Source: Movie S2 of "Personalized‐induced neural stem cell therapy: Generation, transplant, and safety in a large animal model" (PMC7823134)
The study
The authors make induced neural stem cells (iNSCs) from dog skin fibroblasts, using SOX2 and a neural induction medium, as possible carriers of anticancer proteins for brain tumours. They test the cells in culture and then their delivery and safety in healthy dogs.

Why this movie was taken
It is part of the culture tests of cell movement. Canine iNSCs without the therapeutic proteins TRAIL and TK (left, labelled iNSCs, seen in grey transmitted light) and MDA-MB-231-Br human breast cancer cells, a line isolated from brain metastases (right, labelled 231-Br, carrying red mCherry), were seeded in the two wells of an insert. The insert was removed the next day, leaving a gap nominally 500 µm wide, and the cells were imaged in neural induction medium. Single panel. The methods give 66 h of imaging; with 67 frames this suggests about 1 h per frame, but no interval is stated and no clock is printed. Scale bar 200 µm.

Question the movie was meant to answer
How do canine iNSCs move when cultured across a gap from tumour cells, and does their movement have any preferred direction?

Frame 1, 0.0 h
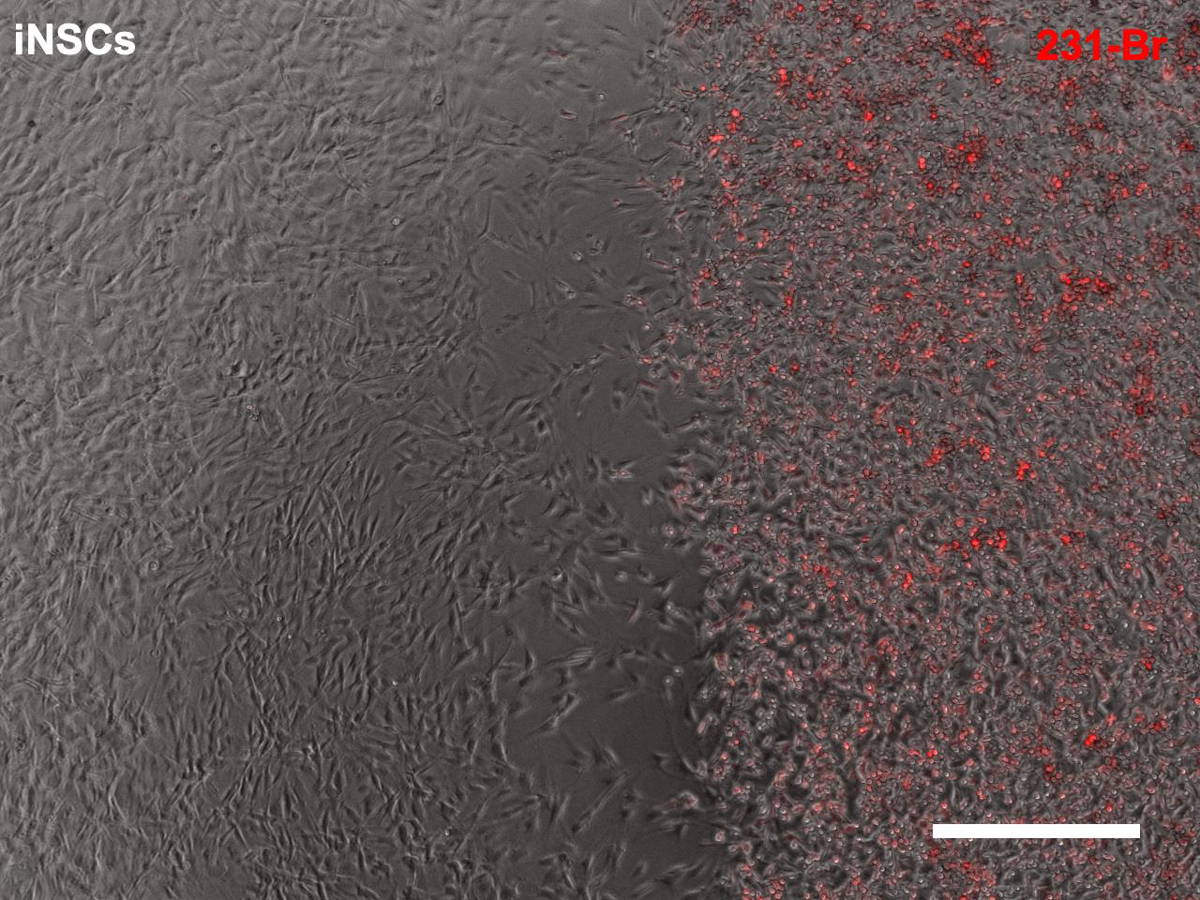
Two migratory cell populations face each other across a strip of bare substrate. On one side are canine iNSCs, skin fibroblasts pushed toward a neural stem state by SOX2 and neural induction medium; on the other are brain-seeking breast cancer cells carrying mCherry. Such cells crawl by extending an actin-driven front, gripping the substrate and retracting the rear. Free space alone can orient them, because contact with neighbours discourages protrusion backward into the crowd. In other work, neural stem cells also follow tumour-secreted factors such as CXCL12, and earlier iNSCs moved toward glioblastoma cells but hardly toward fibroblasts [PMC4740908]. The movie tests whether iNSC movement has a direction, but a gap beside tumour cells offers both cues at once, so advance alone would not prove chemotaxis.

At the start, the iNSCs are spread, spindle-shaped and still fibroblast-like, aligned in local streams. Their front is loose, with single elongated cells scattered in the gap, some almost at the tumour border, so some iNSCs have probably already entered it. The cancer cells form a denser, more abrupt edge, with many small rounded cells and very uneven mCherry, so a dim tumour cell could pass for an iNSC. By the scale bar the strip is only about 190 µm wide where it is clearest, but the sharp, still empty gap of the fibroblast movie (Movie S3) measures much the same. The shortfall from 500 µm therefore does not show early closure, and the bar may read short.

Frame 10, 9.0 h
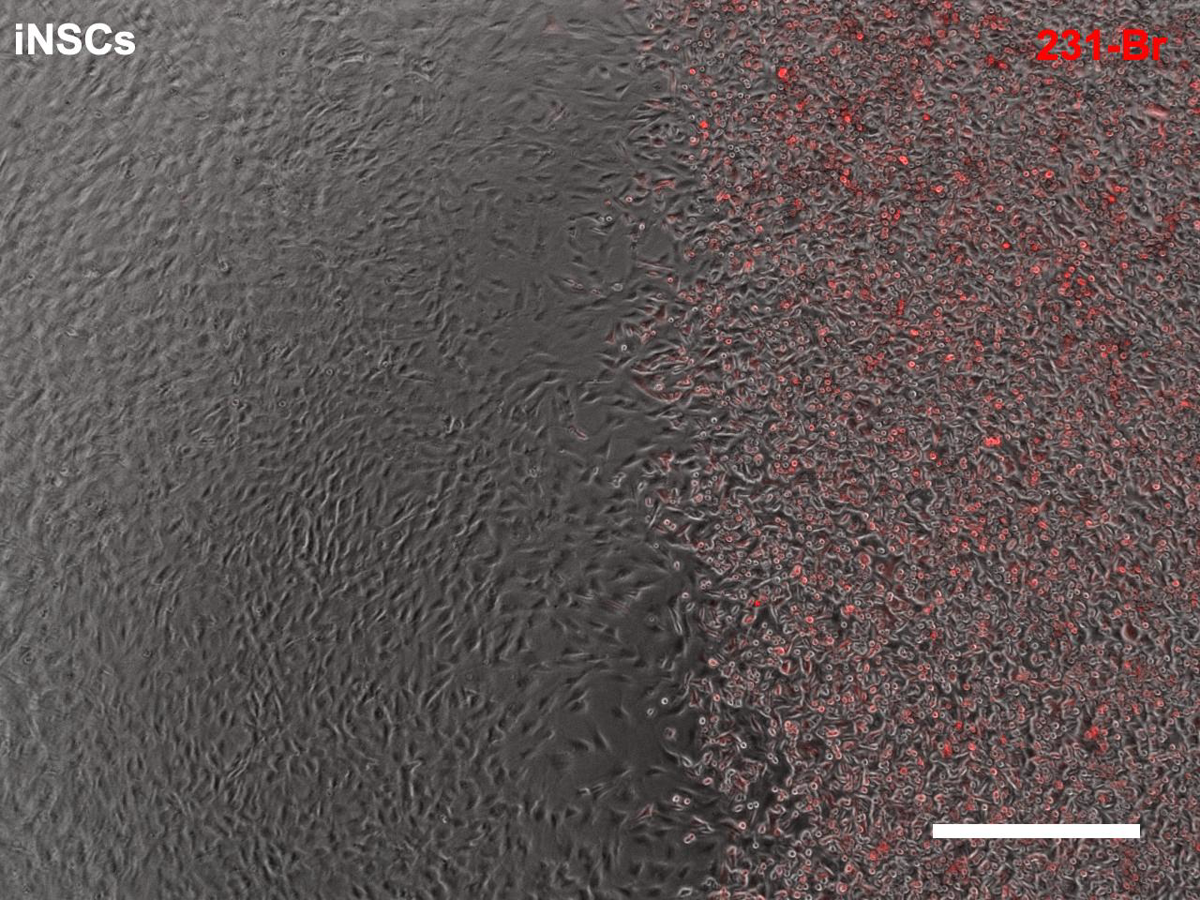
The iNSCs are filling the gap as a loose crowd of individually crawling cells, not as a tight sheet. In the lower half, spread spindle cells now occupy much of the substrate that was bare, leaving a reduced pocket beside the tumour edge. Scattered pioneers make the front hard to define, but its apparent gain is only tens of micrometres in 9 h. That pace suits repeated protrusion and retraction with frequent turning, and many gap cells still lie oblique to the tumour border, so neither free space nor a tumour signal has imposed strict alignment.

The cancer cells contribute too: elongated cells with faint mCherry project into the upper gap, while their lower edge barely moves. Closure is therefore two-sided, and narrowing alone overstates iNSC advance. Behind the edge, cancer cells rearrange locally. The early loss of bright mCherry clusters coincides with sharper focus, so it does not demonstrate reporter loss or death.

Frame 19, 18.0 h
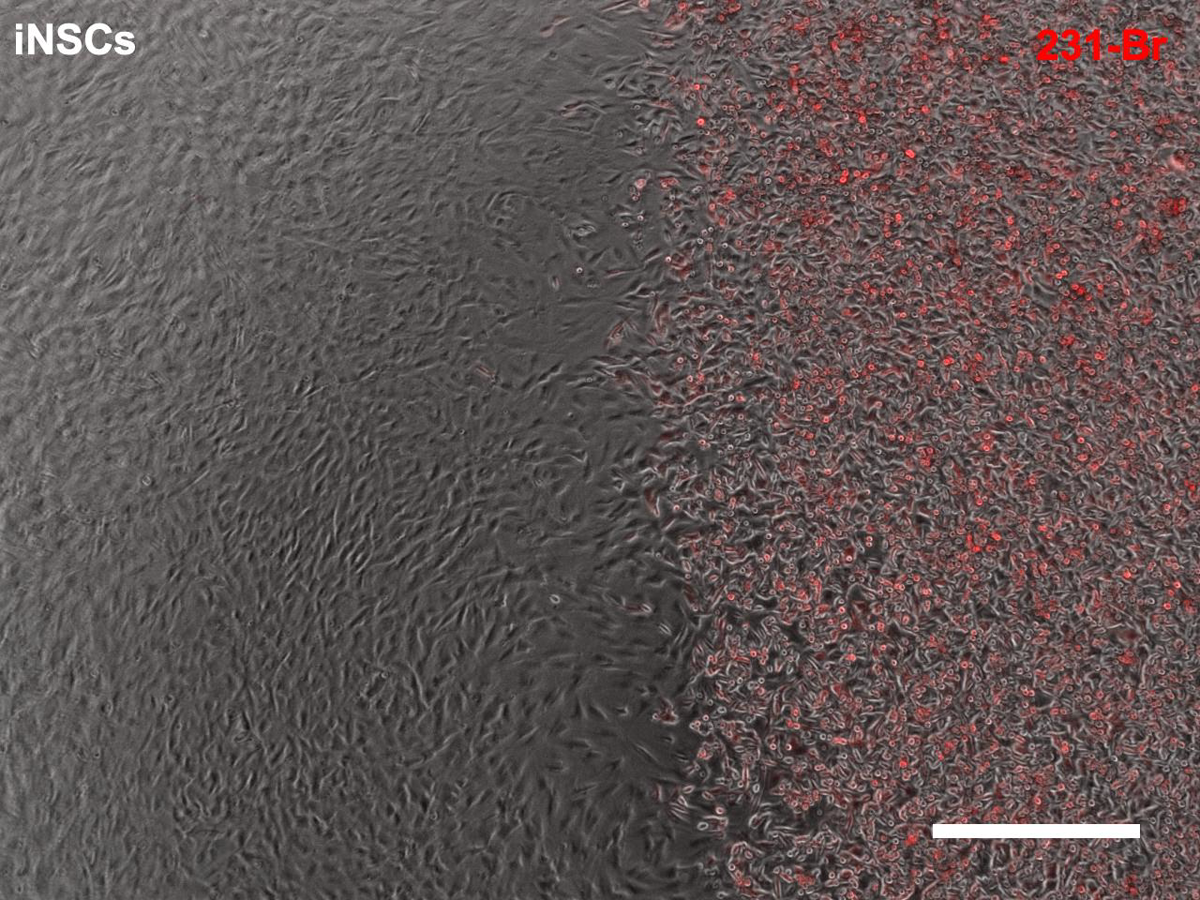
The iNSCs have now largely closed the lower half of the gap and meet the cancer cells along much of it. Spread spindle cells occupy the pocket that was bare at 9 h, while the main tumour edge there has barely shifted, so this part of the closure is mostly iNSC work. Higher up, a bare patch persists with only scattered cells, so advance is uneven, probably reflecting local cell supply and frequent turning. Many iNSCs near the border point obliquely toward it, in line with the streams behind them, which crowd-guided spreading could explain without a tumour signal.

A few elongated mCherry-positive cells now lie well inside iNSC territory. One of them crawled there alone, travelling about 110 µm in 9 h away from the tumour and among the iNSCs, so single cancer cells cross open substrate faster than either front advances. Along the lower tumour margin, dark spaces have opened among the cells and extend further up. That could be local loosening or unlabelled iNSCs slipping in; without an iNSC marker, the frames cannot establish infiltration.

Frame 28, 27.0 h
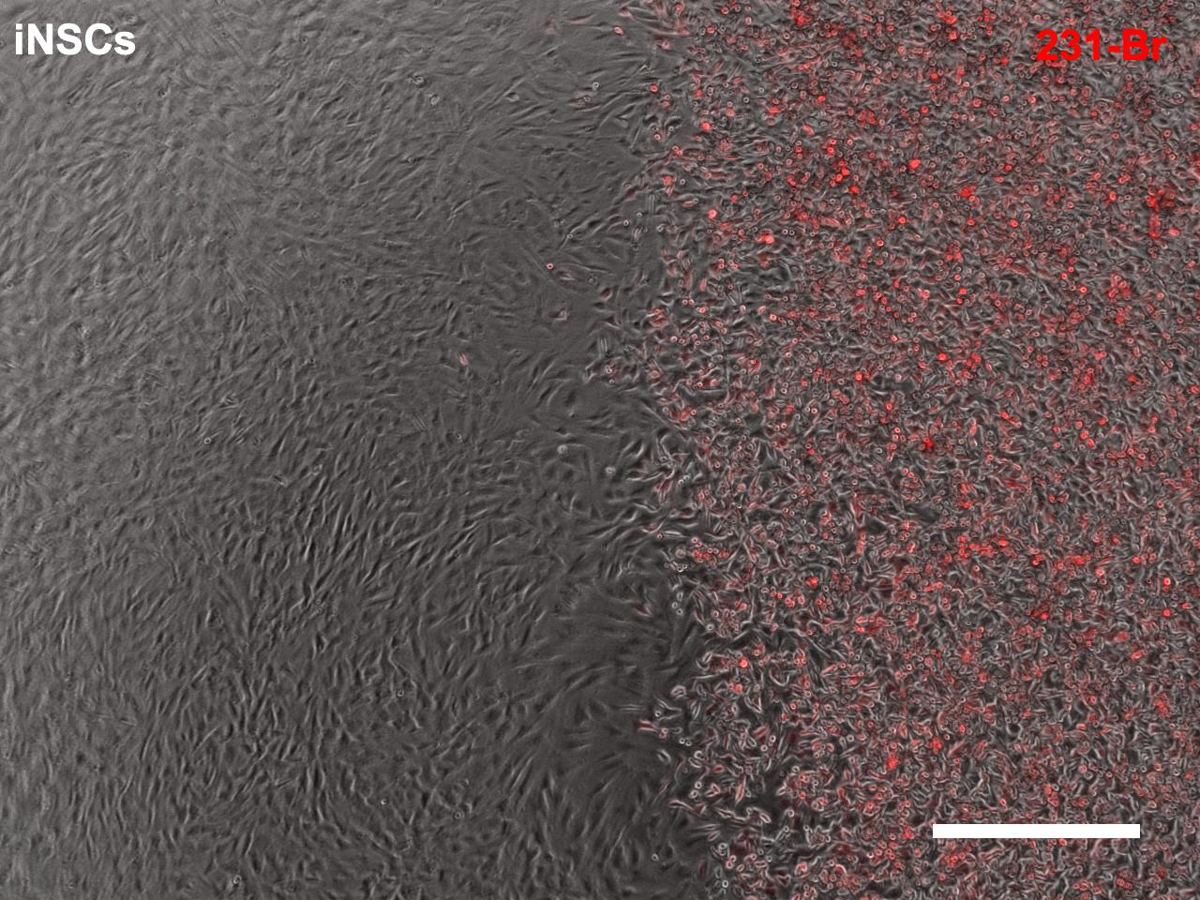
The iNSCs are now closing the last open stretch, the upper bare patch. Spindle cells have entered it from their side, leaving a narrow, thinly populated strip along the tumour edge, which itself shifts little. With less free substrate, the question moves from gap filling to what happens at contact.

In the lower half, iNSCs next to the border form a fan of long, roughly parallel cells pointing at the tumour. Such order often arises as crowded spindle cells align with neighbours, so it shows a shared axis but does not separate crowd pressure from attraction.

The lower tumour margin stays loose: dark spaces among the cancer cells shift, and some lie deeper than before, probably because cells are separating locally or unlabelled iNSCs are wedging in. A few mCherry-positive cells remain inside iNSC territory; one, probably the same cell as at 18 h, has moved only about 20 µm, so crowding may be hindering it.

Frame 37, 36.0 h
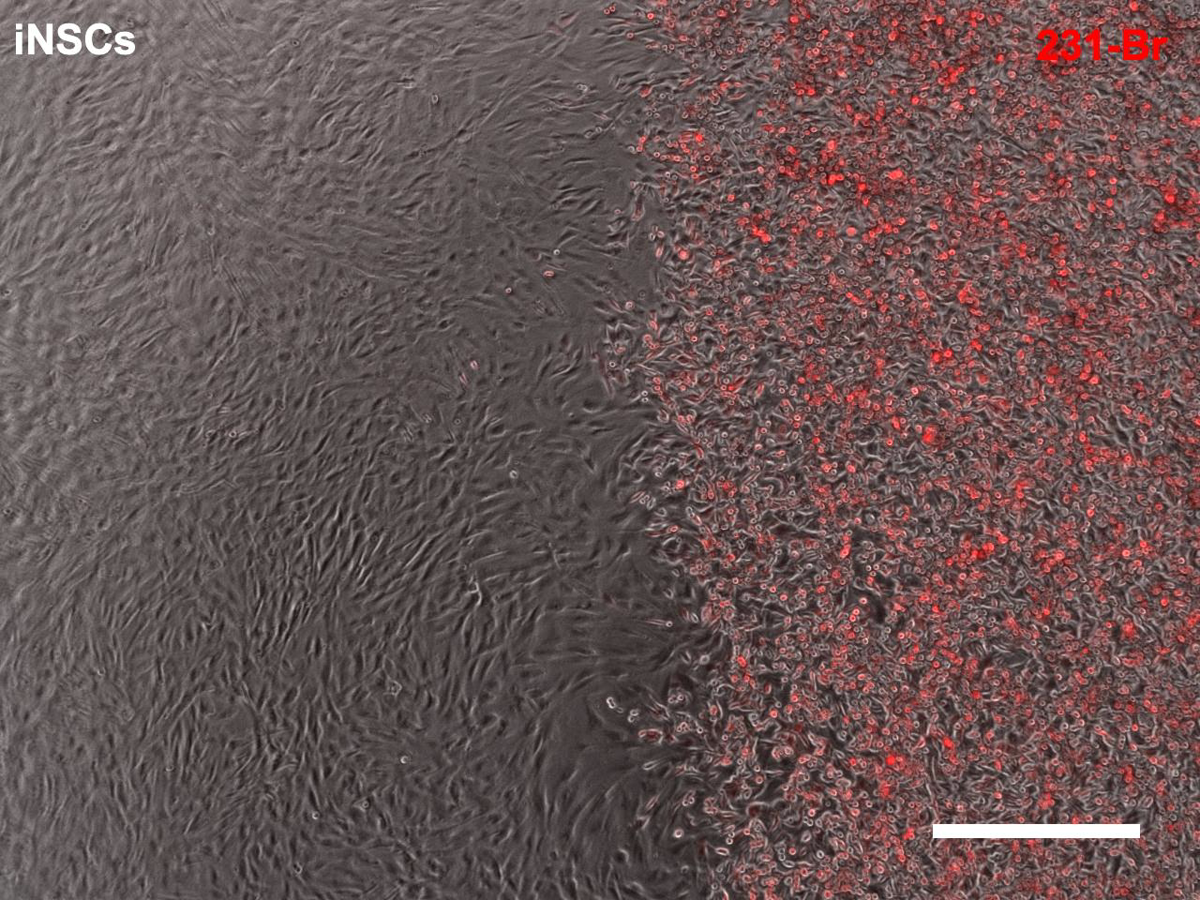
The two populations have reached a slow standoff at their border, although the iNSC layer has not stopped moving. Over 9 h the main border barely shifts, and the iNSC fan below it keeps its shared axis without displacing the tumour edge, yet iNSCs near the border still drift toward it at roughly 0.2–0.3 µm per hour. Contact and crowding are probably limiting net travel, as expected when free space drove much of the earlier advance. Continued attraction should bring iNSCs among the tumour cells, but unlabelled ones there would be hard to recognise.

The upper strip is still not closed: iNSCs beside it point toward the tumour, yet a thinly populated patch remains. Near the lower border, a few rounded pairs without visible mCherry now sit about 25 µm ahead of the leading labelled cells, which have not advanced; they could be dim cancer cells or iNSCs, perhaps dividing. The isolated mCherry-positive cell followed earlier has divided: it rounded at about 28 h, was two cells an hour later, and the daughters now lie only about 20 µm apart. It is therefore alive and cycling, and crowding more probably explains its short travel than ill health.

Inside the tumour margin, the large dark pocket partly refills as smaller ones appear deeper, so cells keep rearranging rather than steadily retreating. Tumour mCherry per area has risen by about a fifth even after allowing for a brief background step in this frame; more or thicker-packed cells would do this, as would more reporter per cell.

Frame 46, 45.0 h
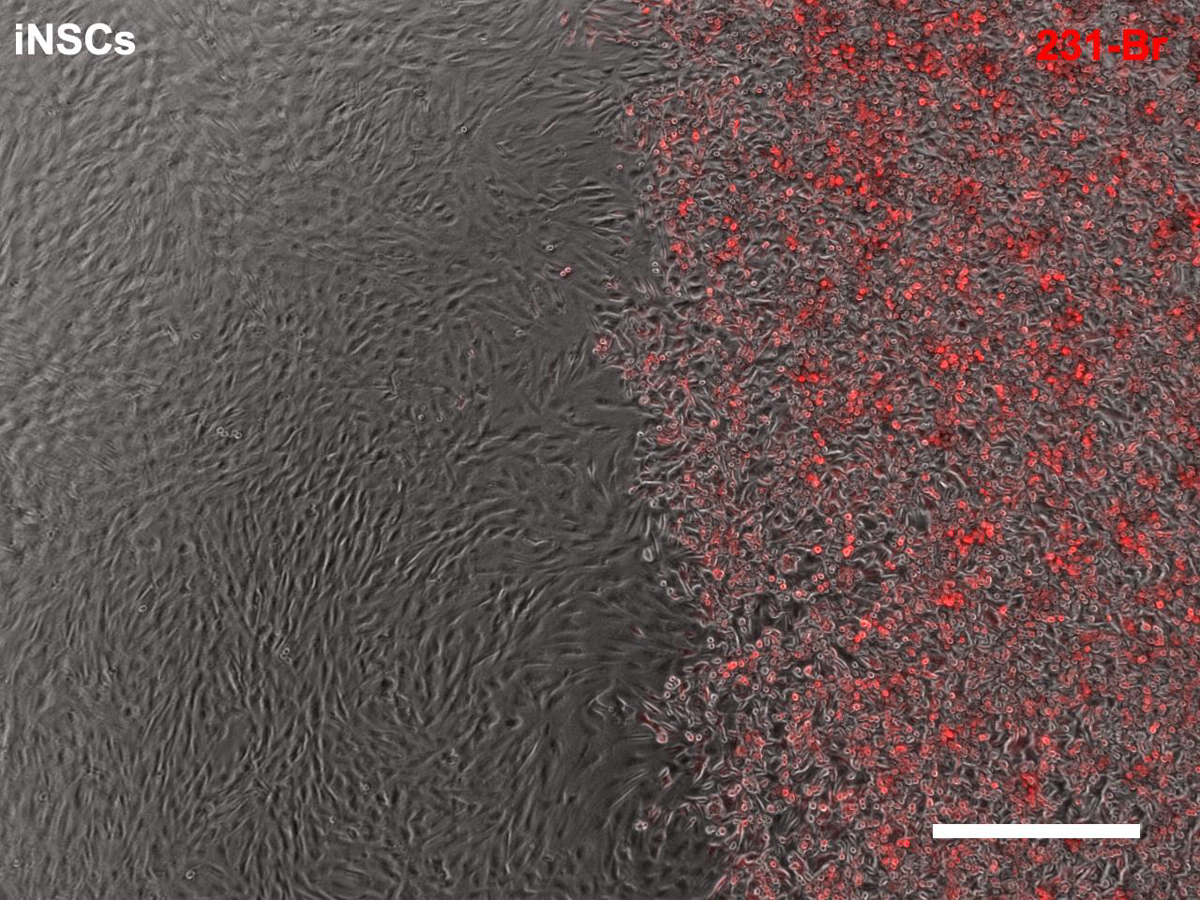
The standoff holds along the border, but cells keep exchanging places within it. The tumour's lower margin has repacked: cancer cells refill most of the dark spaces there, so the earlier loosening was reversible, not progressive loss or clearance by iNSCs. The unlabelled rounded pairs ahead of the lower edge have flattened almost in place, while denser cancer cells close up behind them and the labelled edge itself hardly moves.

Just above, a dark wedge now runs roughly 100 µm into the tumour, in line with the tips of the iNSC fan. It could be iNSCs entering where cancer cells have parted, but nearby spaces have opened and refilled before, and no iNSC label settles it. The iNSCs near the border now drift toward the tumour somewhat faster than before, at about half a micrometre per hour, so contact has not halted them.

In the upper strip, elongated iNSCs now reach the tumour edge in places as that edge creeps outward, so closure is two-sided. At that edge one mCherry-positive cell rounds up and becomes two at about 42 h, so cancer cells at the contact are still dividing. Deeper in iNSC territory, the two daughters of the earlier stray cell have crawled apart to about 50 µm, a slow pace compared with the crossing of open substrate and consistent with crowding. Tumour mCherry per area rises again by roughly 15% once the temporary background step is removed, consistent with continued tumour growth, though brighter cells could contribute.

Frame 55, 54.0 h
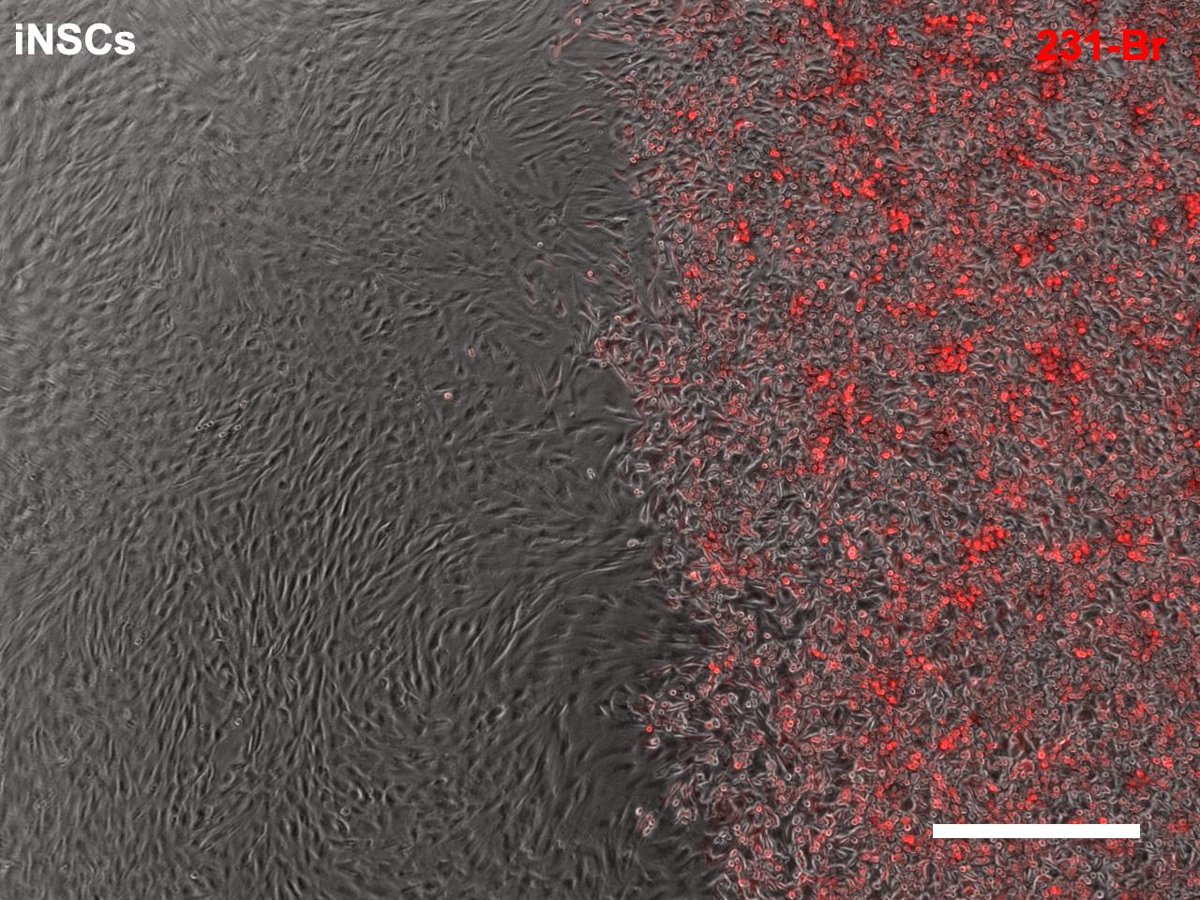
The standoff continues at the border while the iNSC layer keeps pressing slowly against it. The tumour protrusion in the upper half of the border moves by only about a cell's width, and the iNSC fan below keeps its axis toward the tumour without displacing the edge. Yet iNSCs near the border still drift toward it at about half a micrometre per hour, while those deep in the layer show no such drift, so the sheet is probably being compacted, or some cells are slipping in unseen. A persistent attractant could drive this, but crowd pressure and alignment among spindle cells still explain the fan and the drift equally well.

The dark wedge at the fan's tips persists over 9 h but breaks into scattered spaces rather than lengthening clearly, and the lower tumour margin loosens again. The earlier repacking was therefore temporary; either cancer cells shuffling or intermixed unlabelled iNSCs could account for this.

At the top, the dense tumour edge moves by no more than about 20 µm, and the elongated mCherry-positive cells ahead of it were already there at 45 h. One stray mCherry-positive cell, a daughter of the one that divided earlier, has just rounded up after being elongated an hour before, with little net travel; entry into division is the likeliest reading, since its parent rounded the same way, though detachment or death is not excluded by this frame.

